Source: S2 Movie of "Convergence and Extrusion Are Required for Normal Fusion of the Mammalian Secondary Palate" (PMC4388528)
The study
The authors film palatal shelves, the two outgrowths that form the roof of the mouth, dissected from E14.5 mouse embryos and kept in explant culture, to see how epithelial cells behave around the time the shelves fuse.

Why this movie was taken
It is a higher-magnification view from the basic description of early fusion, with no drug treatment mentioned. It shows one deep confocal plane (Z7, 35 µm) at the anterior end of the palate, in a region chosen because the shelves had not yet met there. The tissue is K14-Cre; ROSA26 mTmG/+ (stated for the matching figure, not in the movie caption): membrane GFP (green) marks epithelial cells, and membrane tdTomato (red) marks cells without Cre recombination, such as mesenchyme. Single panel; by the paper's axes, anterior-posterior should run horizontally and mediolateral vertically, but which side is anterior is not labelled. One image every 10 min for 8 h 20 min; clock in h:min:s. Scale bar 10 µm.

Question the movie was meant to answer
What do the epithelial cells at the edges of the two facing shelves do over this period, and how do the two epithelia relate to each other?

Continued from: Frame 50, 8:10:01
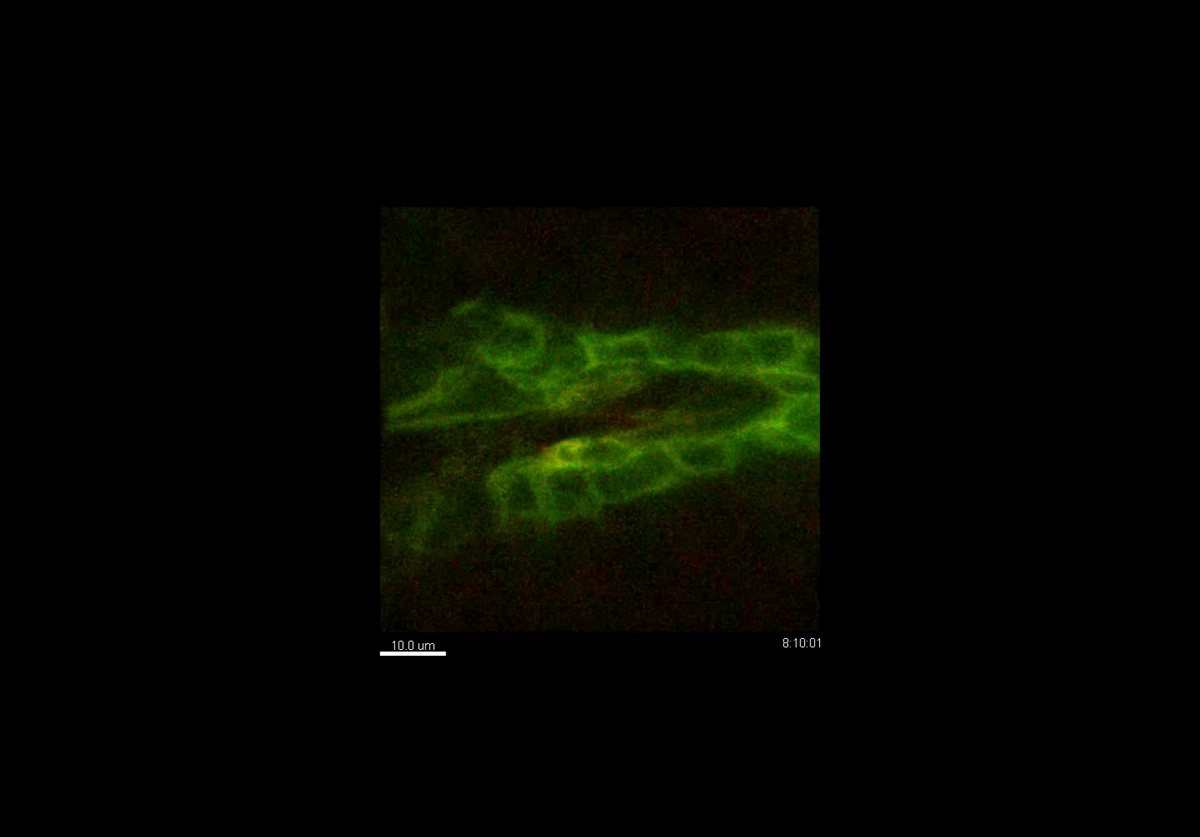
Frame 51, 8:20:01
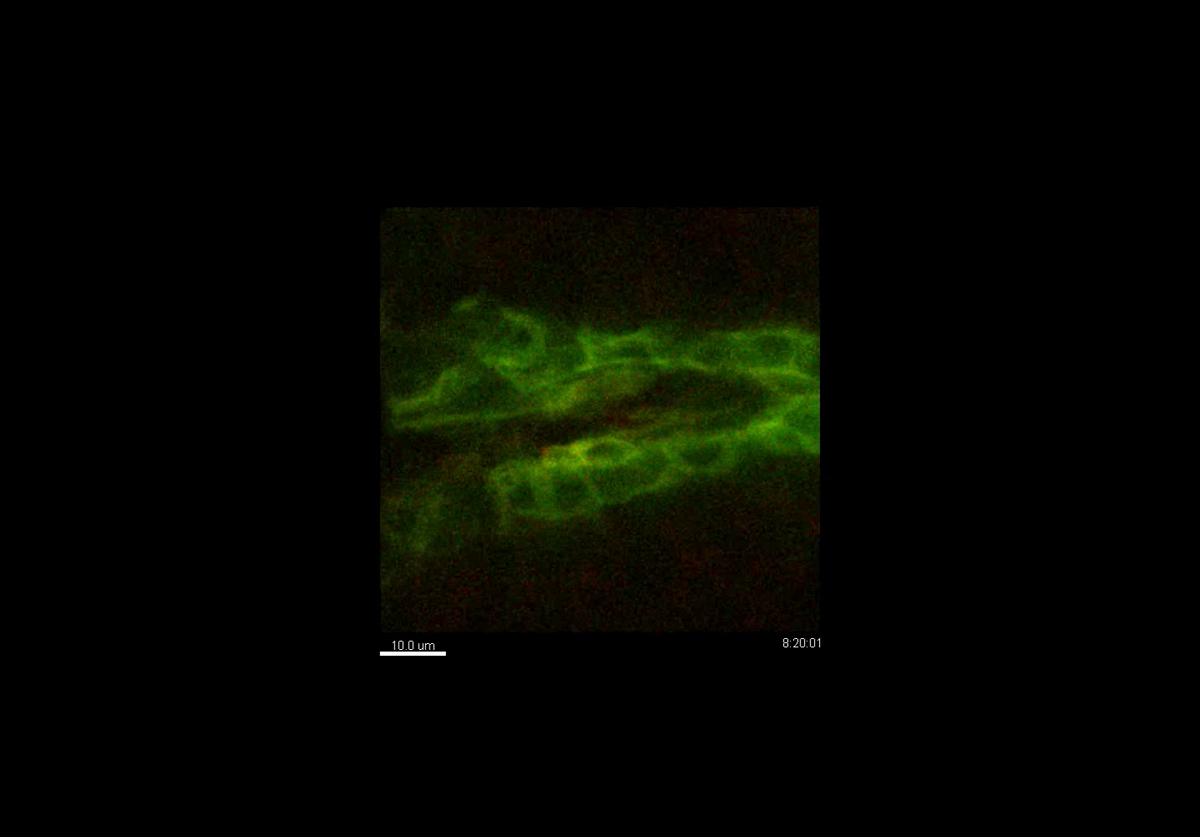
The facing shelf's surface cell keeps remodelling to the end. The small ring at its gap-facing end closes into a solid patch rich in GFP with some tdTomato, and the tdTomato tip persists. The dimmer compartment behind it now has a complete lens-shaped outline, about 8 by 4 µm. The ring was therefore more likely a short-lived membrane fold or a changing optical section than a stable second cell. Contraction of the surface cell would fit, but it is still attached and has not been extruded.

The opposite epithelium's wedge does not measurably advance, though its tip is now within about 1 µm of the edge of the imaged field. The dim band beneath it stays about 4-6 µm wide, with diffuse signal and no sharp contact line. A diffuse GFP and tdTomato lobe still lies in the pocket beneath its smooth membrane, probably a surface cell or process partly out of focus.

Over 8 h 20 min, then, a thin tdTomato thread spanned the gap, a GFP-positive bridge replaced it and broadened as the shelves drew about 5 µm closer, and the bridging cell later lost its outline in this plane, while the epithelia stayed linked at one end. No mixing was visible and no continuous seam formed. This fits contact by active surface cells before stable fusion, but a single plane cannot show contacts at other depths.

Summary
Each palatal shelf has a mesenchymal core covered by epithelium. In normal development, the facing medial edge epithelia adhere into a seam that is later removed. Here two GFP-positive epithelia start about 10 µm apart, linked or nearly so only at one end. From 0:20 one shelf extends a fine GFP-positive protrusion, and from about 0:40 to 0:50 a faint tdTomato thread spans the gap beside it. At 2:10 the opposite epithelium ruffles where the thread reaches it, and by 2:20 a GFP-positive bridge replaces the thread. The bridge broadens into a contact about 13 µm long by 3:30, probably through actin-driven spreading and cadherin adhesion, and leaves an incompletely filled pocket behind it. The shelves keep their spacing until 2:20, then draw about 4 µm closer by 3:30 and about 1 µm more by 4:40, after which they hardly approach. From about 5:00 one epithelium pushes an overhang into the gap. Between 6:20 and 7:00 the bridging cell loses its outline in this plane, but diffuse signal remains where it lay. To 8:20 the overhang thins to a wedge and a surface cell remodels, but no continuous seam forms. Contact thus builds through local protrusion together with real approach of the shelves.

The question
Partly answered. Edge cells send membrane into the gap (0:20 to 2:20), bridge it, broaden that contact as the shelves converge (2:20 to 3:30), and spread over the gap (5:00 to 5:50, 7:10 to 8:10). The epithelia thus go from facing each other to being locally joined. Whether that joint later opens is not settled: its outline fades (6:20 to 7:00), but the space does not become clear lumen, and movement of the cell in depth is more likely than an open channel. The shelves stay linked at the far end. Cell bodies remain with their own epithelium, with no mixing visible. One plane cannot tell detachment from movement in depth, and shared GFP cannot identify a cell's shelf of origin after contact. Stable fusion, mixing within a seam and seam removal are not shown.

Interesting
1. A tdTomato thread spans the gap for about 90 minutes (0:40 or 0:50 to 2:10) before the GFP-positive bridge appears along its path. In another study K14-Cre left palatal periderm unrecombined [PMC10213314], so the thread could be periderm that guides first contact. Confidence: high for the spanning thread and shared path, moderate for periderm, low for guidance. Test: volumetric imaging with a periderm marker (keratin 6 or 17), and laser-cutting the thread.

2. The shelves begin to converge as the bridge forms: almost no approach in the first 2 h 20 min, then about 4 µm in 70 minutes. The bridge could pull the shelves together, or shelf approach could broaden the bridge. Confidence: high for the timing in this plane, low for cause. Test: cut the bridge by laser and measure recoil, inhibit actin or myosin, and use fast z-stacks with each shelf carrying a different reporter, which would also show whether the contact really persists after 7:00.

3. A surface cell compacts near the gap, forming a transient ring and then a solid patch with a tdTomato-rich tip (7:10 to 8:20). It could be contracting before leaving the surface. Confidence: moderate for remodelling, low for impending extrusion. Test: longer volumetric imaging with myosin and cleaved caspase-3 reporters.

